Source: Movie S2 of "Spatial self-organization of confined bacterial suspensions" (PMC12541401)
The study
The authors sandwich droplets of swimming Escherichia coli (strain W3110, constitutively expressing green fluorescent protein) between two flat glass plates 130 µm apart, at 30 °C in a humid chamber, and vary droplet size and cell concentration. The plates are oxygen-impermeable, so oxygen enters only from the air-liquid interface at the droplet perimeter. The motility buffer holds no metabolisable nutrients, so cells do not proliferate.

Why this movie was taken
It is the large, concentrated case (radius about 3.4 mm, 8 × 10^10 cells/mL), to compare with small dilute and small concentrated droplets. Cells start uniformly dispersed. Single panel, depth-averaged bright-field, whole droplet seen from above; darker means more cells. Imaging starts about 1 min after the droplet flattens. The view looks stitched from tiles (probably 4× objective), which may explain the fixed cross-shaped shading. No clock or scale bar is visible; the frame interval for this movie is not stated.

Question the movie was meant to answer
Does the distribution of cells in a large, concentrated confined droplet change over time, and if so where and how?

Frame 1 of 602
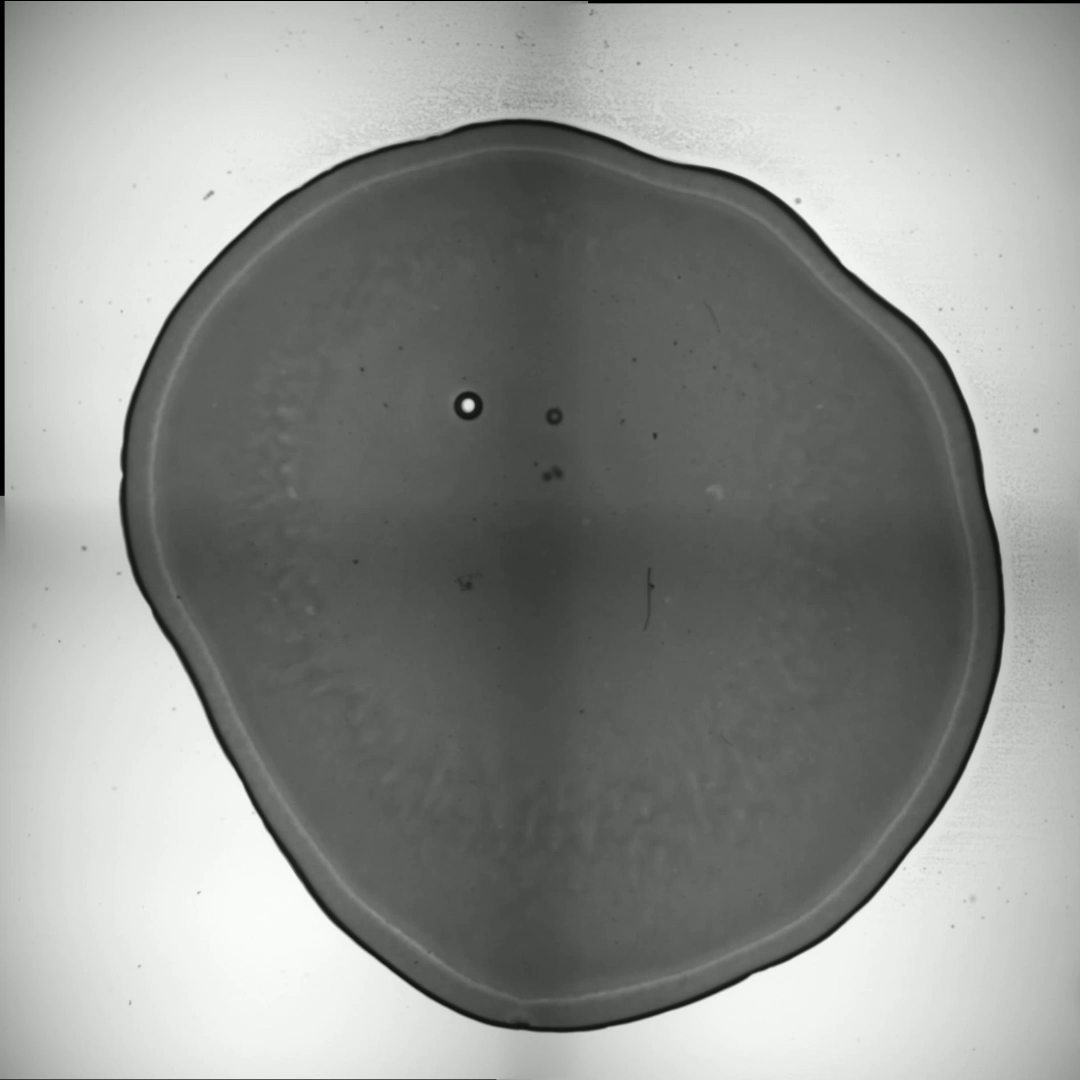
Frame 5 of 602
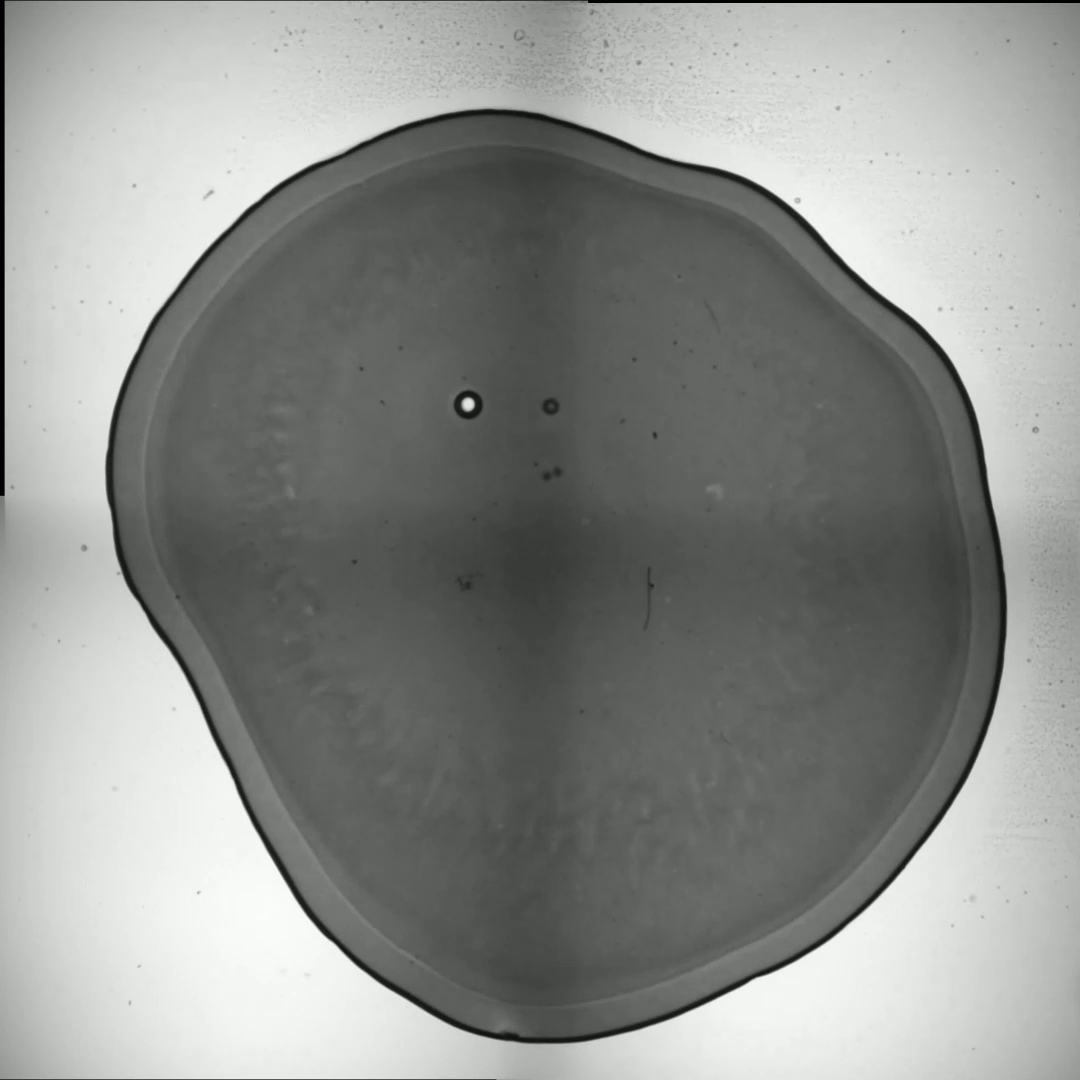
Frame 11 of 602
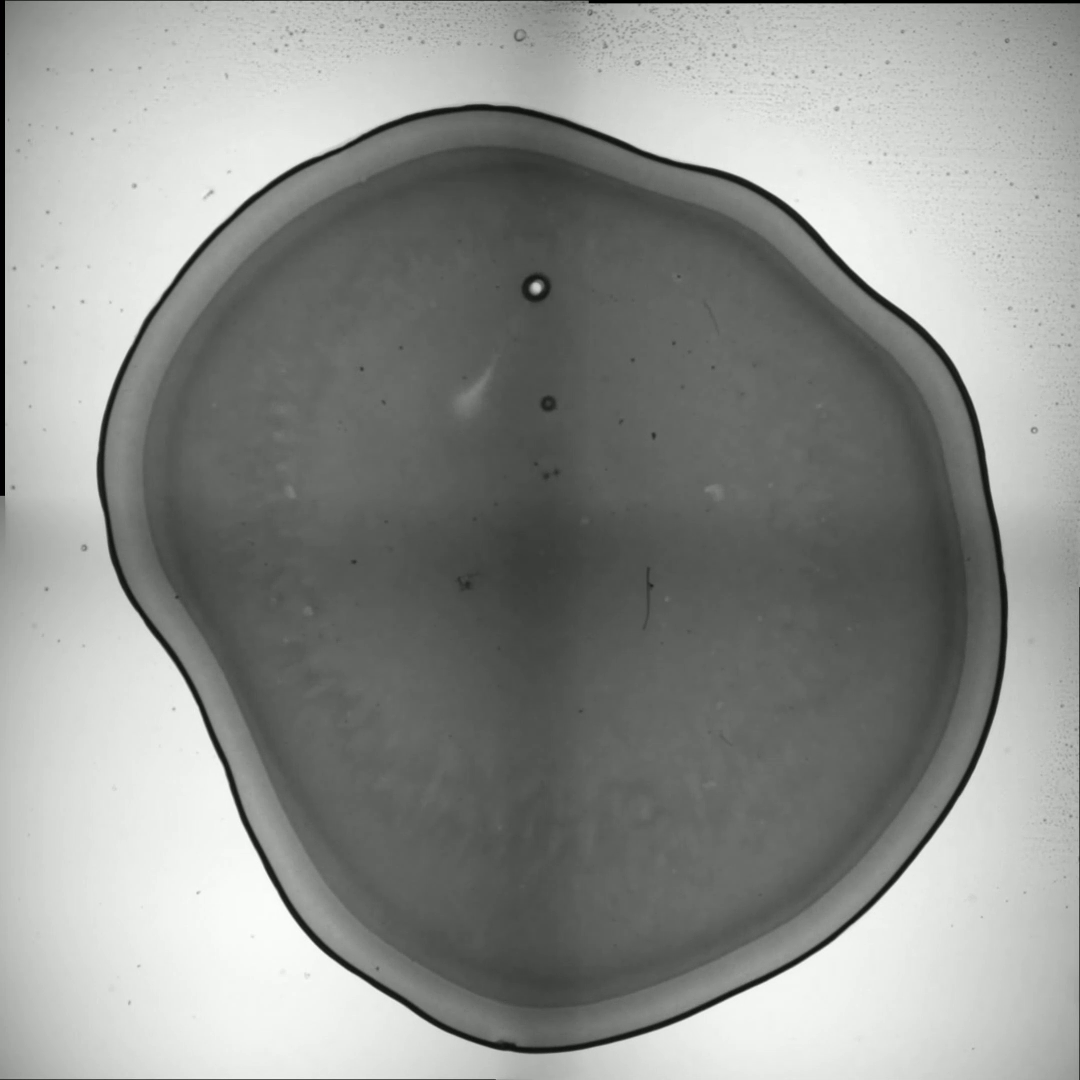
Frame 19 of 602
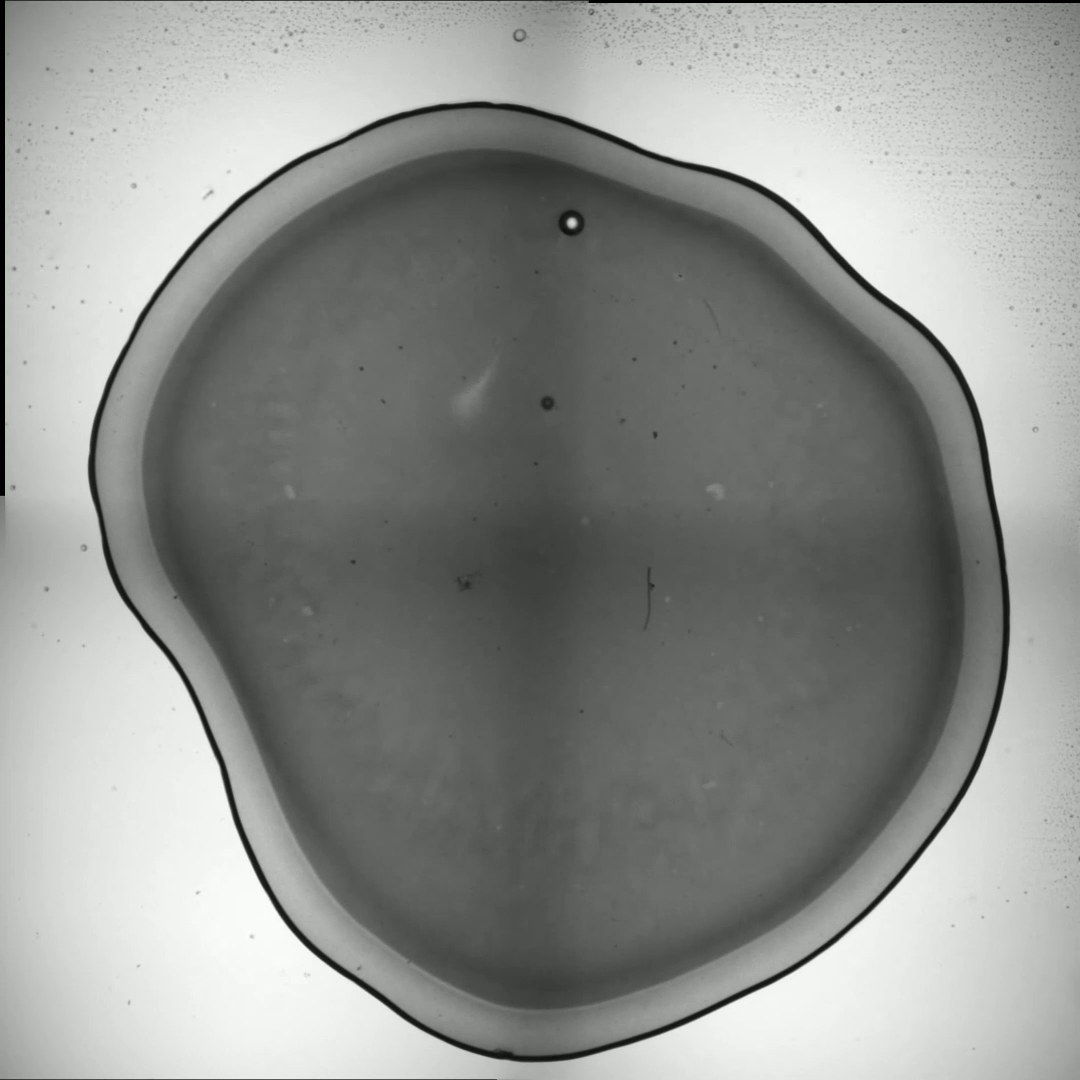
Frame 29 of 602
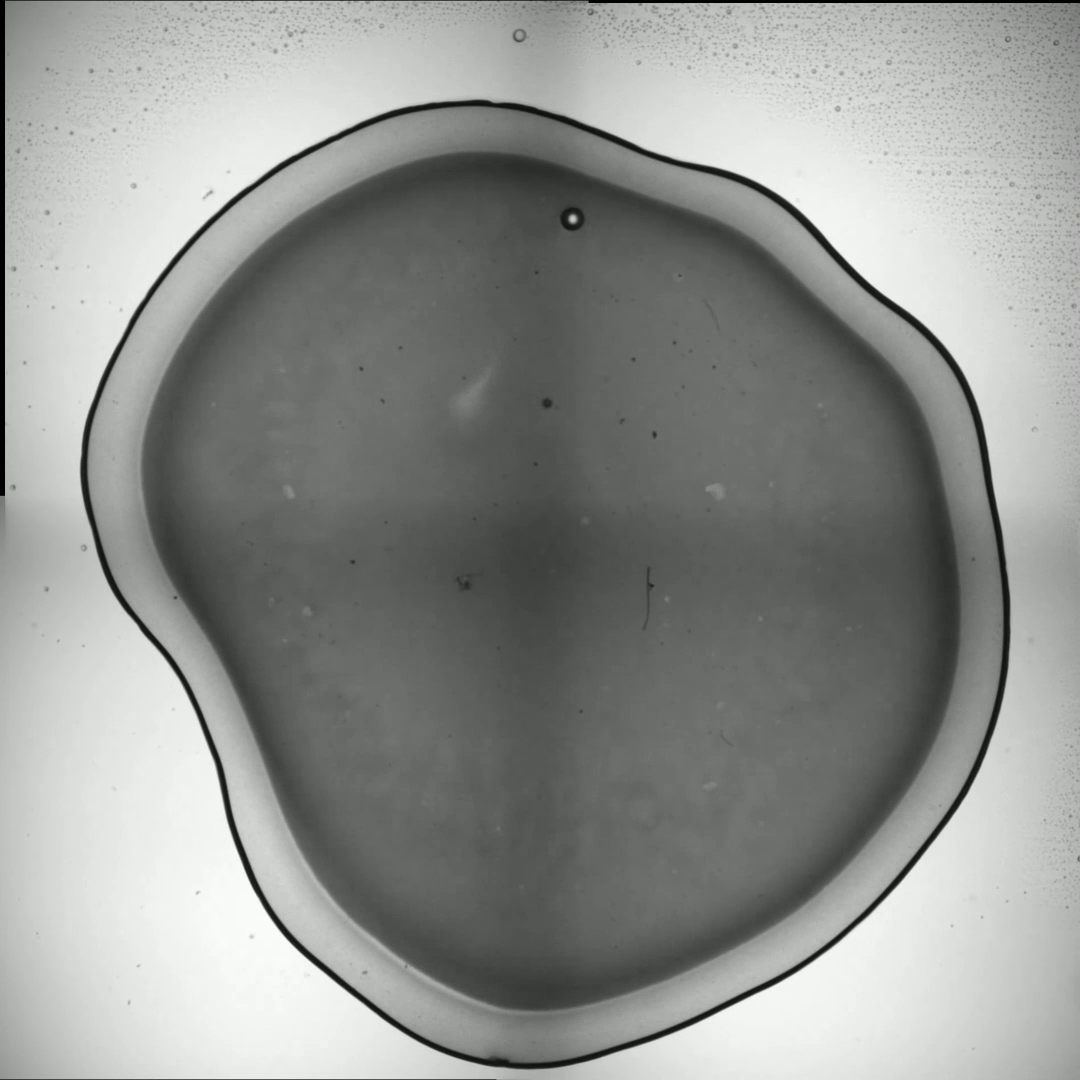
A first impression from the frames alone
Cells vacate the best-oxygenated zone and pile up on its inner side, with no visible crowding at the air edge. Frames: the rim pales all round while a dense belt forms just inside it; no dense layer is seen at the air interface. Established: E. coli can be aerotactic, so gathering toward a favourable oxygen level might be expected. Inference: slowing where proton-motive force fails would trap cells and could outweigh any aerotactic pull outward, a self-generated separation without growth or adhesion. Oxygen and swimming are not measured here, so avoidance of high oxygen is not excluded.

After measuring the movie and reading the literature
Bacteria leave airy rim, pile up inside
In one large, crowded droplet, the oxygen-fed outer rim loses bacteria while a dark belt builds up where cells stop swimming, a result the source paper already reports and plots, though its simulation of this droplet shows no such belt.

What cannot be tested here comes first: oxygen and swimming speed were not measured in this droplet and no receptor mutant was used, so the cause is inferred from other experiments in the paper.

The observation itself holds, in one droplet. Belt brightness relative to core falls from 0.98 to 0.445 by frame 157, and the belt spreads from 12% to 98% of the perimeter, against noise of 1-2%. In bright field the air-edge line does not thicken after frame 29. That is weaker than 'no crowding': a thin layer could hide in the meniscus, and the paper's fluorescence profiles peak at the air edge. The droplet also spreads, so the wide rim at lower left is largely new area, while at right the core edge truly retreats. Core brightness drifts, and belt gain is anywhere from 7 to 96% of rim loss depending on correction.

A belt appears in the one other whole concentrated droplet opened (S4) and not in the dilute one. In S4 the dark ring starts some way inside the core edge, which a sink exactly at the boundary does not predict. In the close-up, shell texture changes at once while core texture persists, though less firmly beside the boundary. The paper supplies the rest: oxygen near zero at the core of a small droplet, inward flow beside the core with fluorescence rising in it and falling in the shell, and no core in a flagella-less strain. That flow is much weaker in a second figure at the same density.

The paper states the finding in words and plots it. Related work shows swimmers gathering where they slow, in oxygen-limited algae and light-driven E. coli. Oxygen avoidance is unlikely, since cells gather at the air edge in S6.

One mismatch remains. The simulation of this droplet shows no belt. I first blamed the form of the motility flux. A simplified re-run says otherwise: at the paper's parameters neither form makes a belt at 10 min (0.97 and 0.98 of starting density); one appears only with the alternative form and aerotaxis cut tenfold or removed (1.79, 2.47). This is a lead about the model, from a rough solver that fails to hold the core later. The finding is the paper's own.

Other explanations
1. Avoidance of high oxygen: about 5%. For: the best-aerated zone empties. Against: edge accumulation in S6 (1 movie, lower cell density); outward flow in the outer shell; S4 ends without a core and darker toward the air edge. No receptor mutant was tested.
2. Dilution as the droplet spreads: explains much of the rim widening at lower left, not the belt or the core-edge retreat at right. About 3% as main cause.
3. Optical change (settled or packed cells scatter differently): contributes, as core brightness drifts. Against it as sole cause: fluorescence in SI Fig. S2 also shows core gain and shell loss, and the nonmotile strain forms no belt. About 2%.
4. Collective vertical circulation delivering cells to the core edge: top-down flow about 100 um outside the core splits into two streams. About 5% as the main driver instead of random swimming; it is compatible with the sink and cannot be separated here.

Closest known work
PMC12541401 (source; opened): same movie, observation and mechanism; nothing in the observation is left as new.
PMC8633776 (opened, passages), nearest outside paper: confined Chlamydomonas consume oxygen, slow in the oxygen-poor centre and accumulate there; model density scales as v^-2. Same: self-made oxygen gradient, slowing, separation. Differs: alga, slowed rather than arrested, no edge belt in the passages read.
PMC6534614 (opened, passages): light-powered E. coli, density inverse to speed, pile-up at the border of an unlit zone. Differs: imposed light.
PMC6092124 (opened, passages): E. coli collect in dim, slow regions. Differs: imposed light.
PMC6299137 (abstract only): UV-made active-passive interfaces in swarms.

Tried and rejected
Mass balance between rim and belt: depends on the core-fade correction (7-29% or 51-96%), so no cell count claimed. grad(Dc) alone, and a 5-min arrest delay, as fixes for the missing belt: both failed. Model times beyond 10 min not used because the core did not hold. Line width in frames 1-5 unusable because the suspension itself is near threshold. My first report said S4 ends near uniform; the profile does not support that (54-61 near the edge, 93-95 at the centre) and it is withdrawn. Repeated frames: none seen in the sampled differences. Last S6 frame is blank and ignored.

